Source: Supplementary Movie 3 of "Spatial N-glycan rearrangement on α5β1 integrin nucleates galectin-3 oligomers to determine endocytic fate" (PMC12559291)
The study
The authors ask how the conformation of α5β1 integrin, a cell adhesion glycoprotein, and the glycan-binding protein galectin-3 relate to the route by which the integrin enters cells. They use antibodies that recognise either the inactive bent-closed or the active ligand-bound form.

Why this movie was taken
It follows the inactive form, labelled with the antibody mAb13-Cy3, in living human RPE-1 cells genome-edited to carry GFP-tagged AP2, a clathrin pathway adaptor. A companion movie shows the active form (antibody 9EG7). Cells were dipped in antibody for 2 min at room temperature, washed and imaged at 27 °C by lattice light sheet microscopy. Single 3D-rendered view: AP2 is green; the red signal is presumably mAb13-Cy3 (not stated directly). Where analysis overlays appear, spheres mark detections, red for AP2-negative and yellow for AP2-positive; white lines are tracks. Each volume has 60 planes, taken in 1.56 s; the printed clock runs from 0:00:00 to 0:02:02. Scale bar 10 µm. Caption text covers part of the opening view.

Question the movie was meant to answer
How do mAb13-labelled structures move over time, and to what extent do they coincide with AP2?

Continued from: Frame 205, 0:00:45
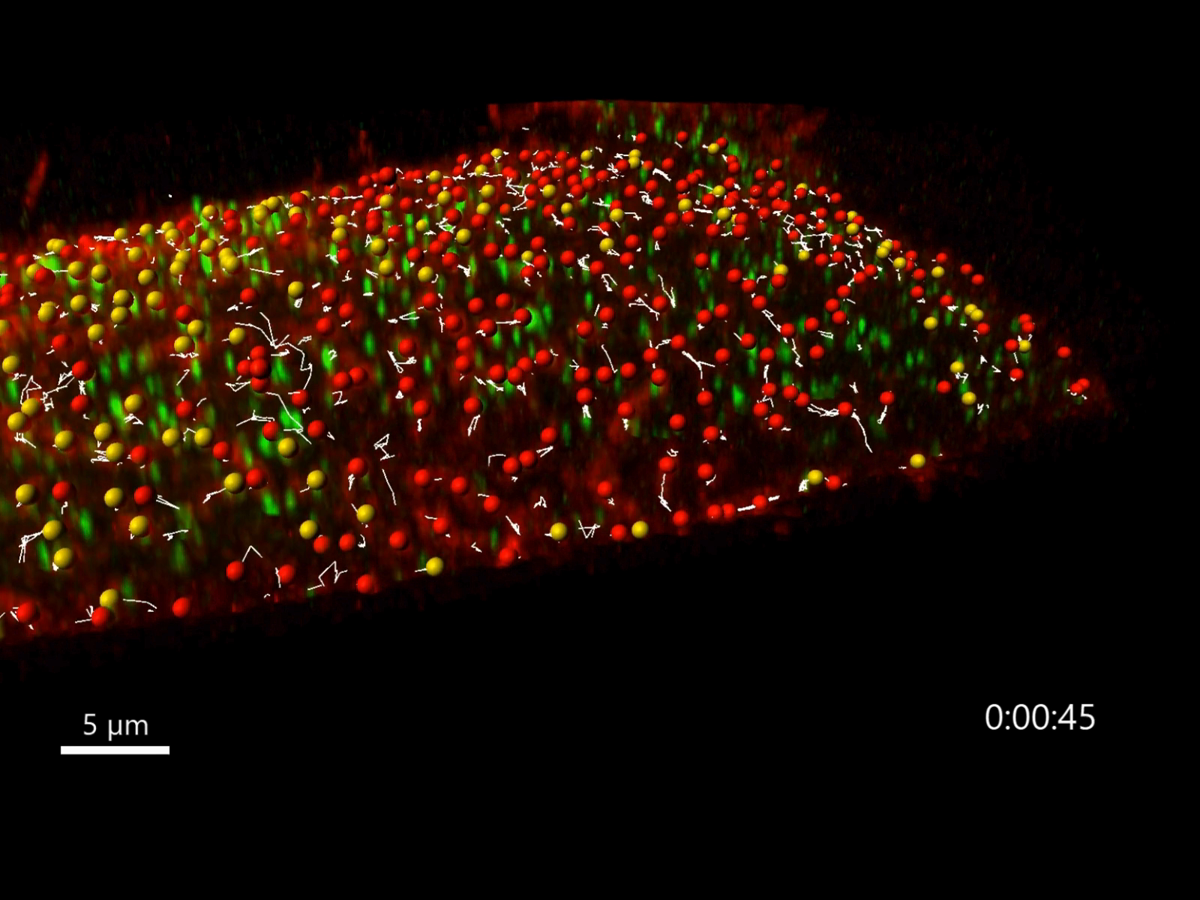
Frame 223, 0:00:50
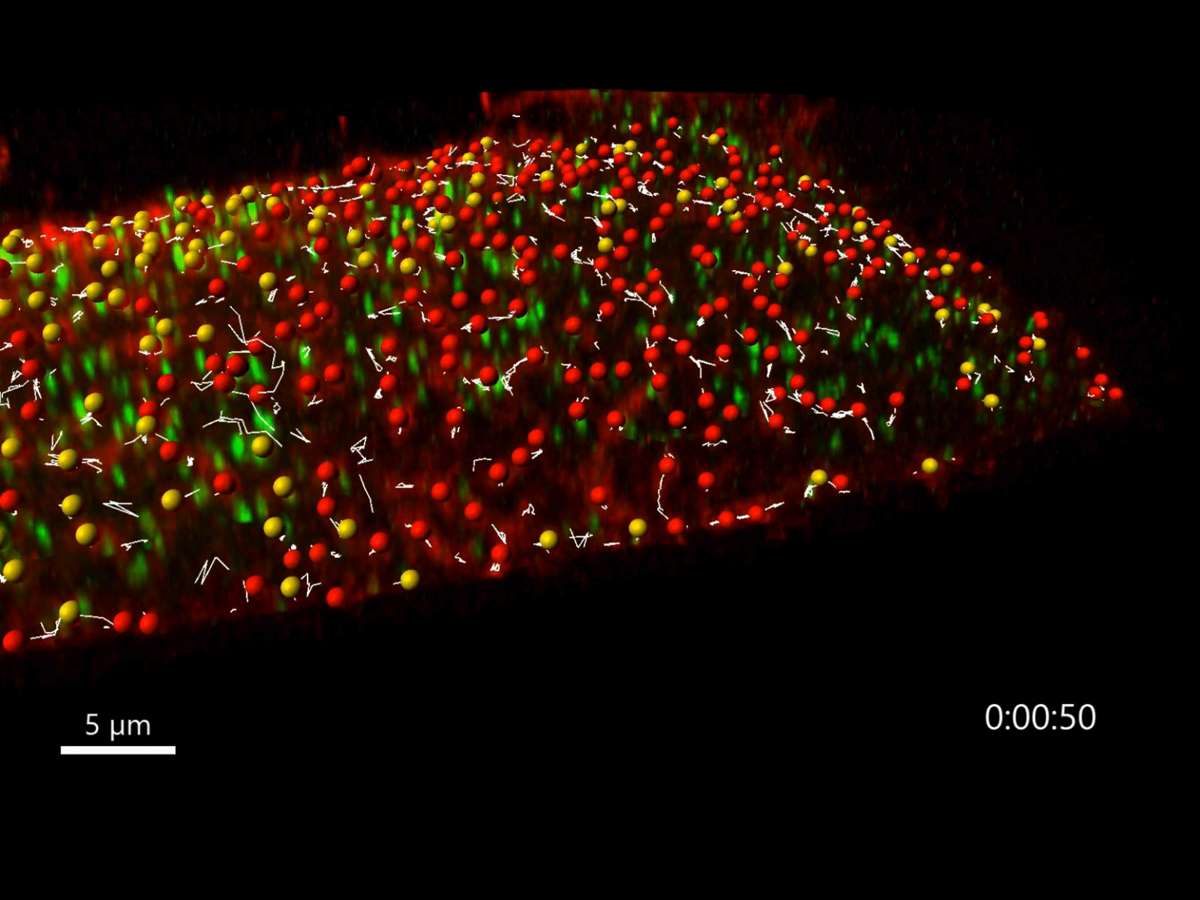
Inactive α5β1 without AP2 rearranges beside the branching tangle, while many neighbouring AP2-positive structures hold position as anchored pits would. The tight group of four persists for five seconds but loosens; one member ends about 1 µm from the centre, at the tangle's junction. Persistence argues against simple detection flicker, while loosening argues against steady gathering. Separate puncta drifting in the membrane, or a changing tubule detected at several points, would both fit.

The tangle's curved arm also gains a bend of roughly 0.5–1 µm, with an AP2-negative detection at its tip, so I was wrong to treat the whole tangle as past positions. This is slow enough for lateral drift or a carrier.

Nearer the broad end, one AP2-positive detection shifts by about 1 µm in a single volume, then largely stops. A membrane-anchored pit rarely moves so fast, so probably a different pit was detected. An AP2-negative detection beside the older loop vanishes by 0:49, but that alone does not show uptake.

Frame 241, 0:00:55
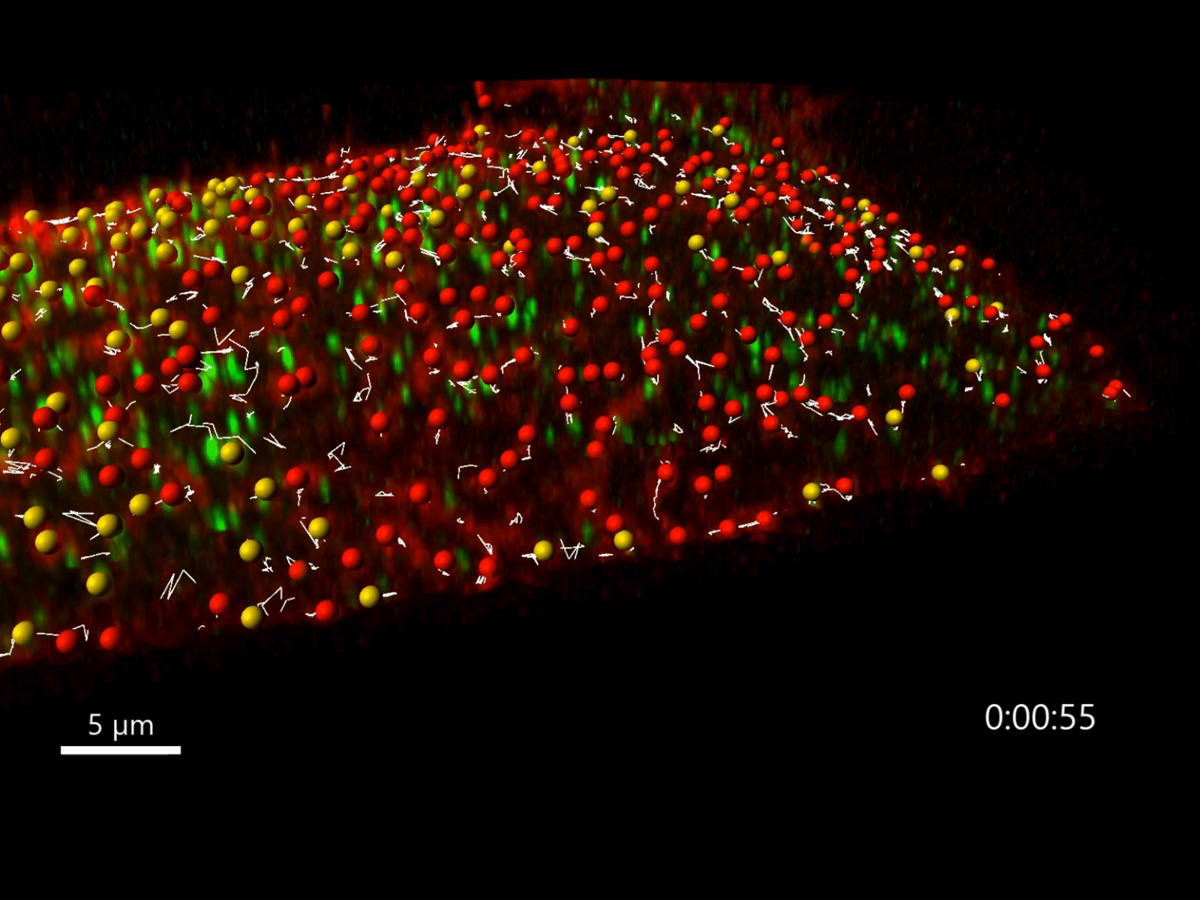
Inactive α5β1 gives its best candidates yet for joining existing coated pits. Near the broad end, by 0:52, an AP2-positive detection appears over a faint AP2 patch that carried none at 0:50, and remains to 0:55. Integrin may have been captured there, though mAb13 already present could have crossed the detection threshold. A second AP2-positive detection appears by 0:52 at the end of an existing zigzag track and also persists, so that site may simply have been detected again.

Beside the branching tangle, the AP2-negative group loses the member that had moved to the junction, then by 0:53 the detection at the arm's tip. The remaining three stay together, so gathering and dispersal are both unsupported. Nearby, one AP2-positive detection shifts about 1 µm toward a steady neighbour by 0:53 and stops, which fits switching between sites better than an anchored pit moving.

A straight path beyond the older looped one shortens and vanishes, probably because displayed tracks expire, so vanishing paths do not mean uptake.

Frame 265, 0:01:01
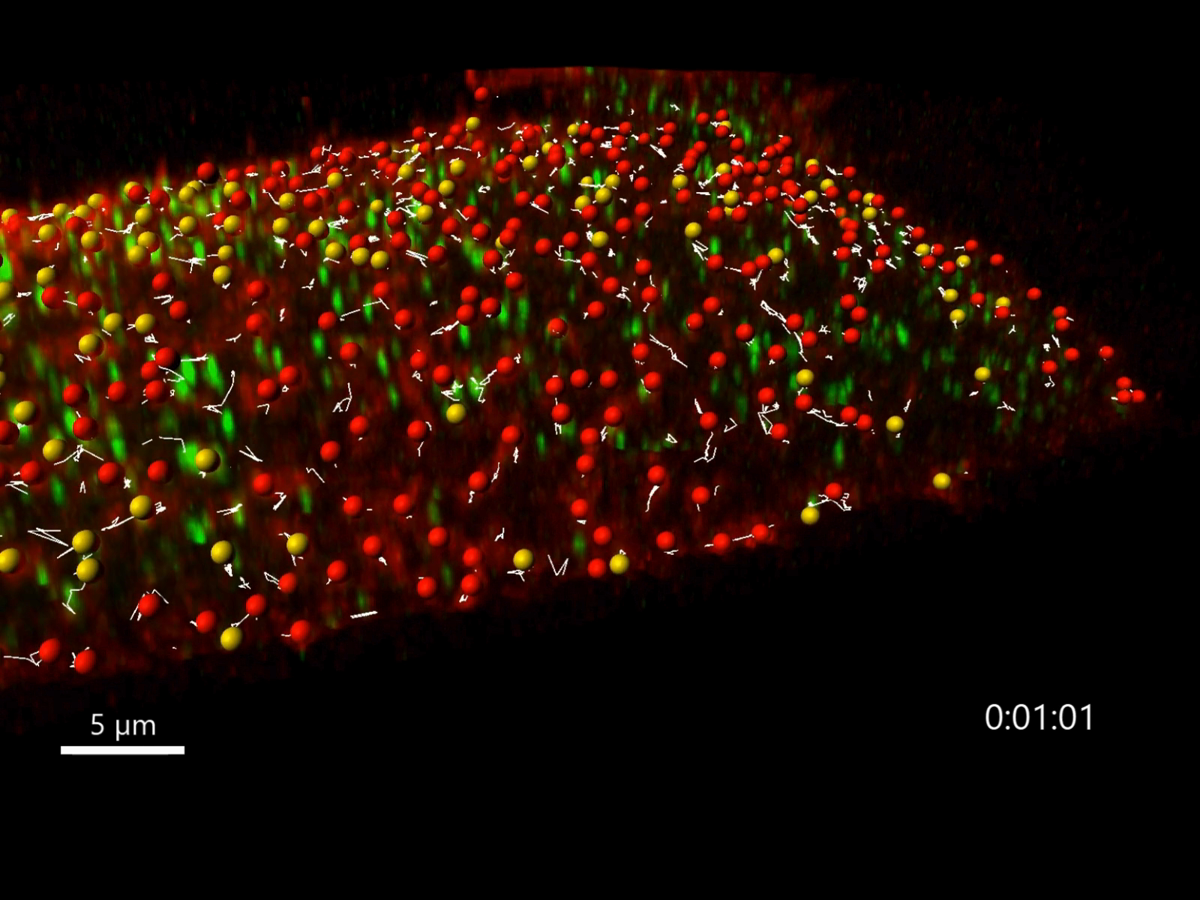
Inactive α5β1 shows one gradual movement at an AP2-positive site, while the bright AP2 clusters hold position. Near the broad end, one of two neighbouring AP2-positive detections closes on the other, from about 2.3 to 1.1 µm apart over six seconds. The approach spans several volumes, so a single switch between sites explains it less well. A faint AP2 patch remains beside its trailing path, however, so the integrin may be drifting in the membrane past separate pits rather than a pit moving.

Toward the tapering end, an AP2-positive detection appears by 0:57 and persists to 1:01, consistent with integrin captured by a pit or crossing threshold.

Nearby, an AP2-positive and AP2-negative pair is detected alternately, first one, then both, then only the AP2-positive member. This weakens my earlier AP2-loss candidates, because closely spaced integrin puncta can mimic uncoating. Shrinking of the tangle and neighbouring path further supports track expiry.

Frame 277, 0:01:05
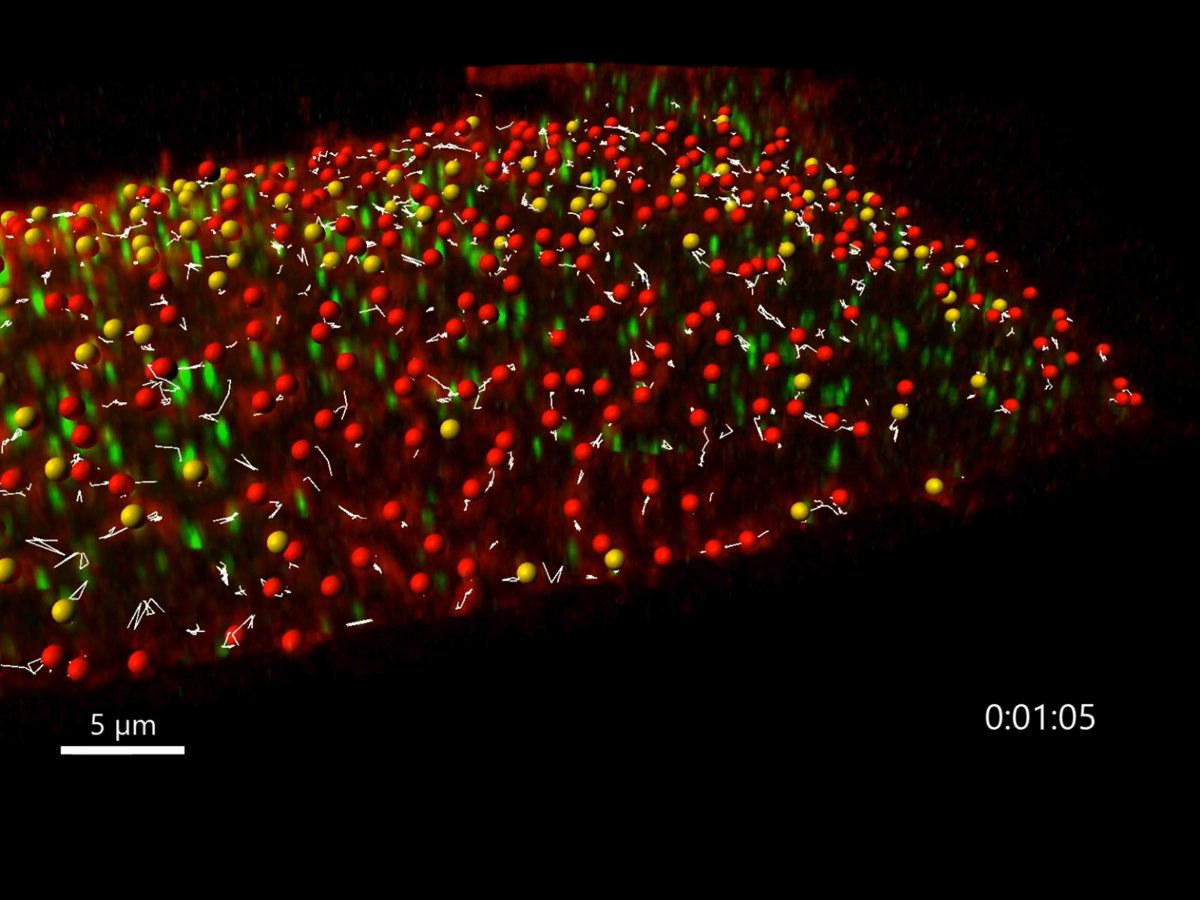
Inactive α5β1 does not complete the approach I described near the broad end. By 1:03 one of the two AP2-positive detections is lost, and the other lies about 1.2 µm away, back along the trailing path near the faint AP2 patch, where it remains at 1:05. My case for steady membrane drift is therefore weaker: integrin may have reversed direction, but tracking that alternates between puncta at separate pits fits at least as well.

Nearby, an AP2-positive detection disappears by 1:03 and leaves a compact zigzag, as expected of integrin confined at one site. No AP2-negative detection replaces it by 1:05, so uptake, dispersal and falling below threshold all remain possible. Closer to the edge, an AP2-positive and AP2-negative pair becomes a single AP2-negative detection between their former positions. That resembles AP2 loss, but the neighbour could simply have shifted. Where the old branching tangle has largely expired, its AP2-negative neighbours now leave a new, compact tangle, which fits closely spaced puncta exchanging places or being linked together. The bright AP2 clusters persist, and one AP2-positive structure beside them holds its place, as an anchored pit would.

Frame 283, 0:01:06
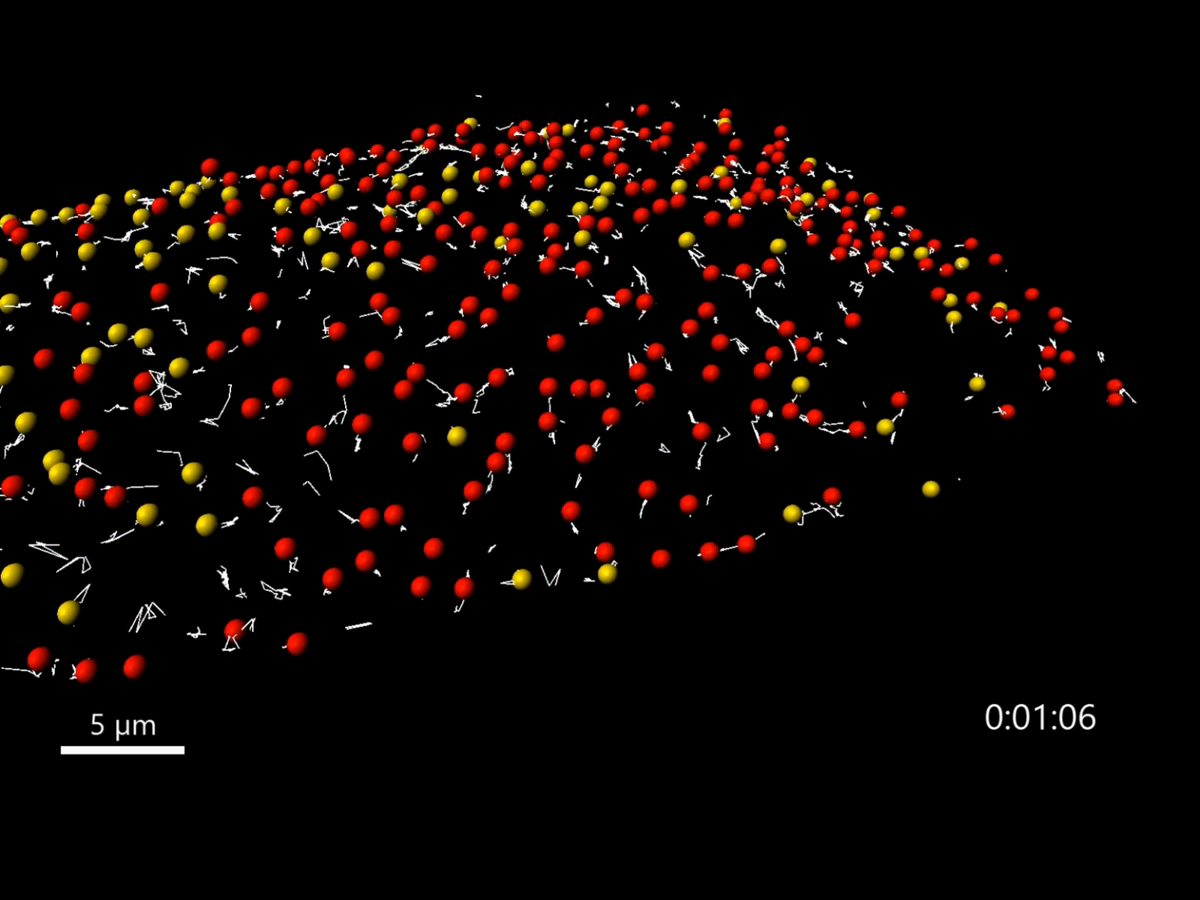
Inactive α5β1 stays divided between AP2-positive and AP2-negative structures over this single volume. The fluorescence is now hidden, leaving only detections and tracks, so neither protein has been lost and AP2 can be judged only from each detection's class.

Beside the new tangle next to the bright AP2 clusters, two overlapping AP2-negative detections give way to one AP2-negative detection about 1 µm away and one AP2-positive detection projected near where a bright AP2 cluster lay at 1:05. This could be integrin entering a coated pit, but a punctum already there and newly resolved from its neighbours fits equally well. The bright clusters probably lie at another depth, so this cluster need not be the AP2 that the detection was matched to. Nearer the edge, another AP2-positive detection appears next to an AP2 patch at the end of an existing track, so that site was probably detected again.

Conversely, an adjacent AP2-positive and AP2-negative pair becomes a single AP2-negative detection between them. Gains and losses within one volume argue for detection switching over coordinated capture or uncoating.

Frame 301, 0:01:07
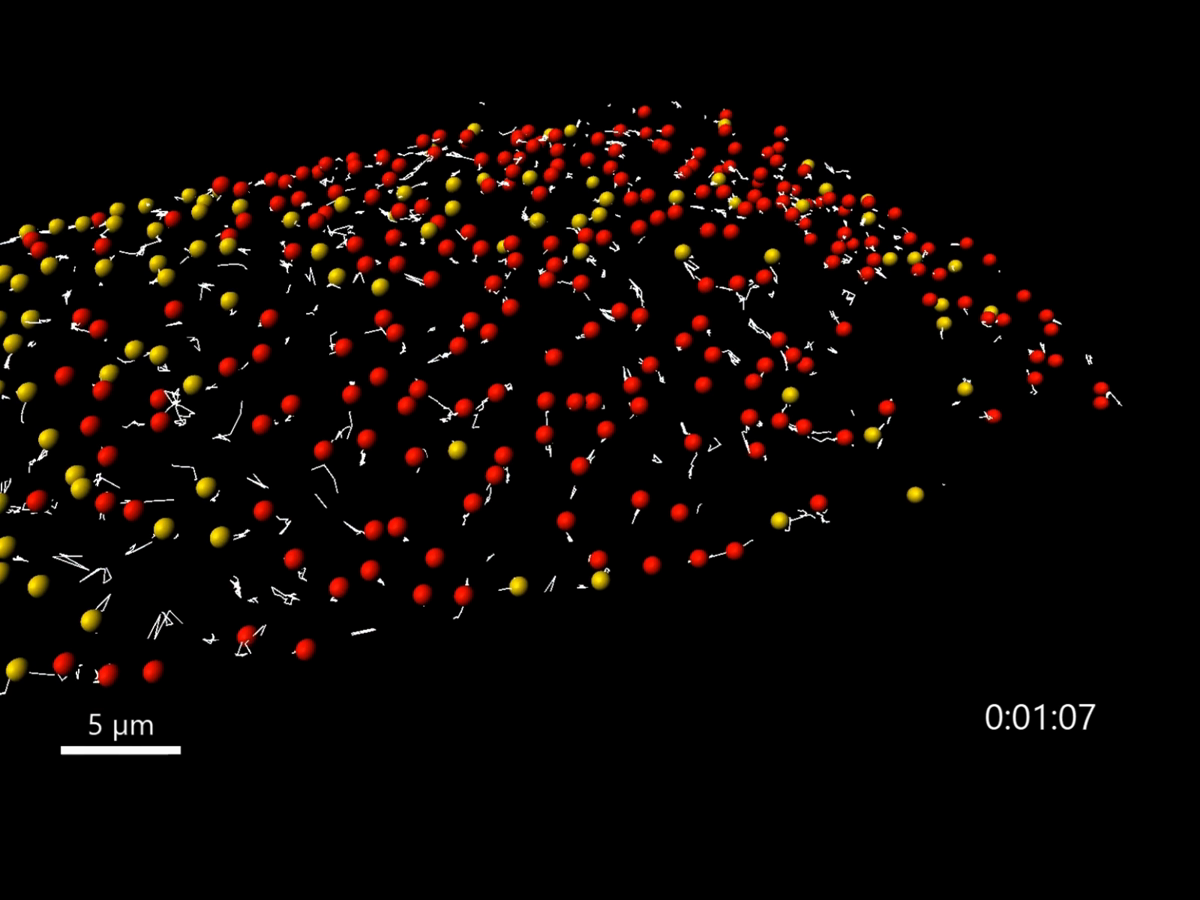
Inactive α5β1 shows no resolvable change here. The same AP2-positive and AP2-negative structures, including the close pairs and the branching tangle beside the broad end, keep their classes and arrangement while the view turns. Detections entering at the broad end come into view with that turn, so they are not newly captured integrin. The step is about a second, shorter than one 1.56 s volume, so this is probably the same measurement redrawn. It therefore cannot count as fresh evidence that pits are anchored.

With fluorescence hidden, the regional bias is easier to see: AP2-positive integrin is common toward the broad end and scattered along the far margin, while structures across the middle are overwhelmingly AP2-negative. Coated pits may be scarcer or capture less integrin there, but AP2 falling below the detection threshold could look similar. AP2-negative integrin could be free surface patches, clathrin-independent carriers or uncoated vesicles, and these detections cannot distinguish them.

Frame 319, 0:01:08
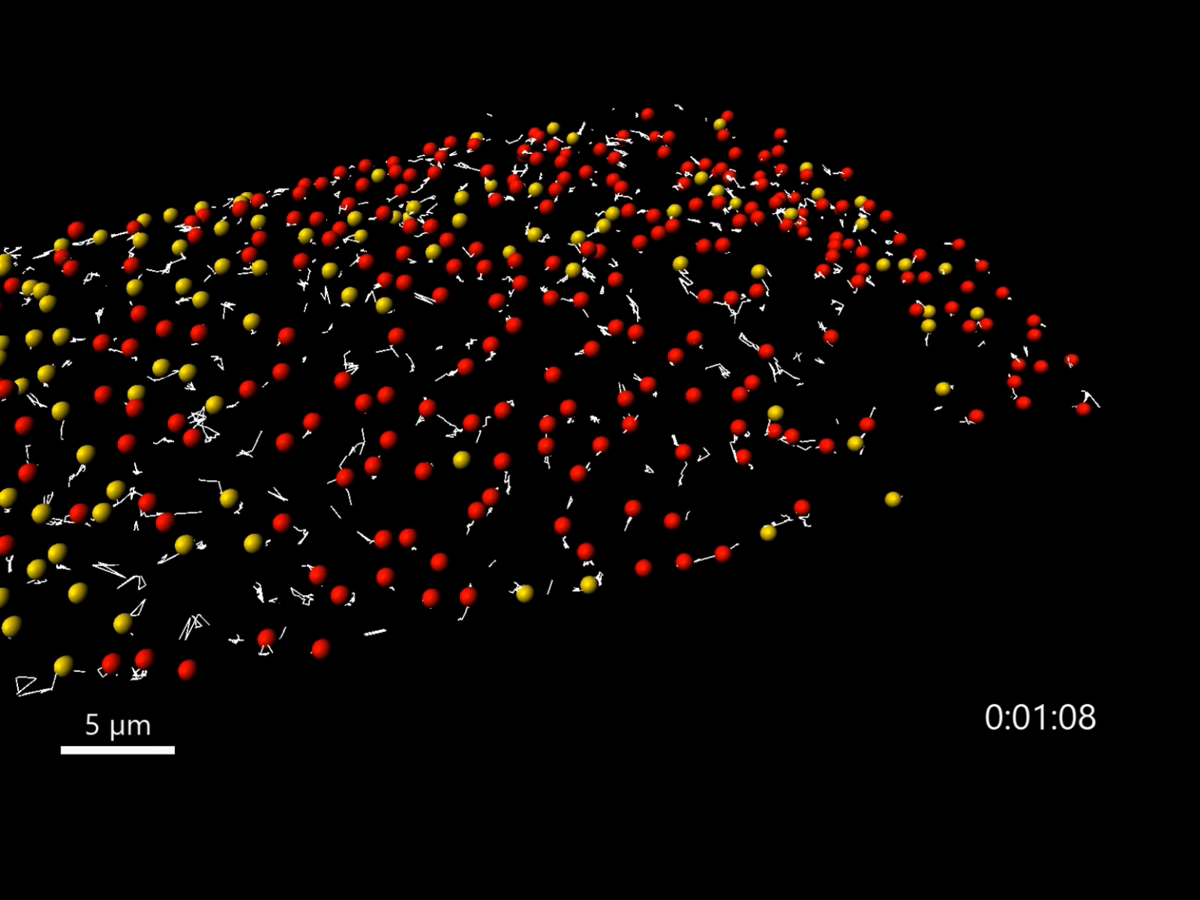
Inactive α5β1 changes once here, as expected for one new volume, and the arrangement then holds while the view turns. Most AP2-positive structures near the broad end, including a close pair above the branching tangle, keep their spacing and class, consistent with anchored pits. AP2-negative structures do so equally, about 80% in each class, so position alone does not separate pits from other confined integrin.

The remaining detections turn over. Two AP2-negative detections appear together between existing ones above that pair, while another, below the tangle, is lost and leaves only its short track. Arrival and loss within about 1.5 s fit puncta crossing the detection threshold better than uptake, though small carriers moving in or out of detection are possible.

Not every AP2-positive site is still: below the tangle, two overlapping detections separate from about 0.5 to 1.2 µm in that single step, and a neighbouring AP2-negative detection shifts by roughly 0.7 µm. Anchored pits seldom part so quickly, so the detector probably resolved different integrin puncta within a crowded patch. I see no convincing AP2 gain or loss on a single structure.

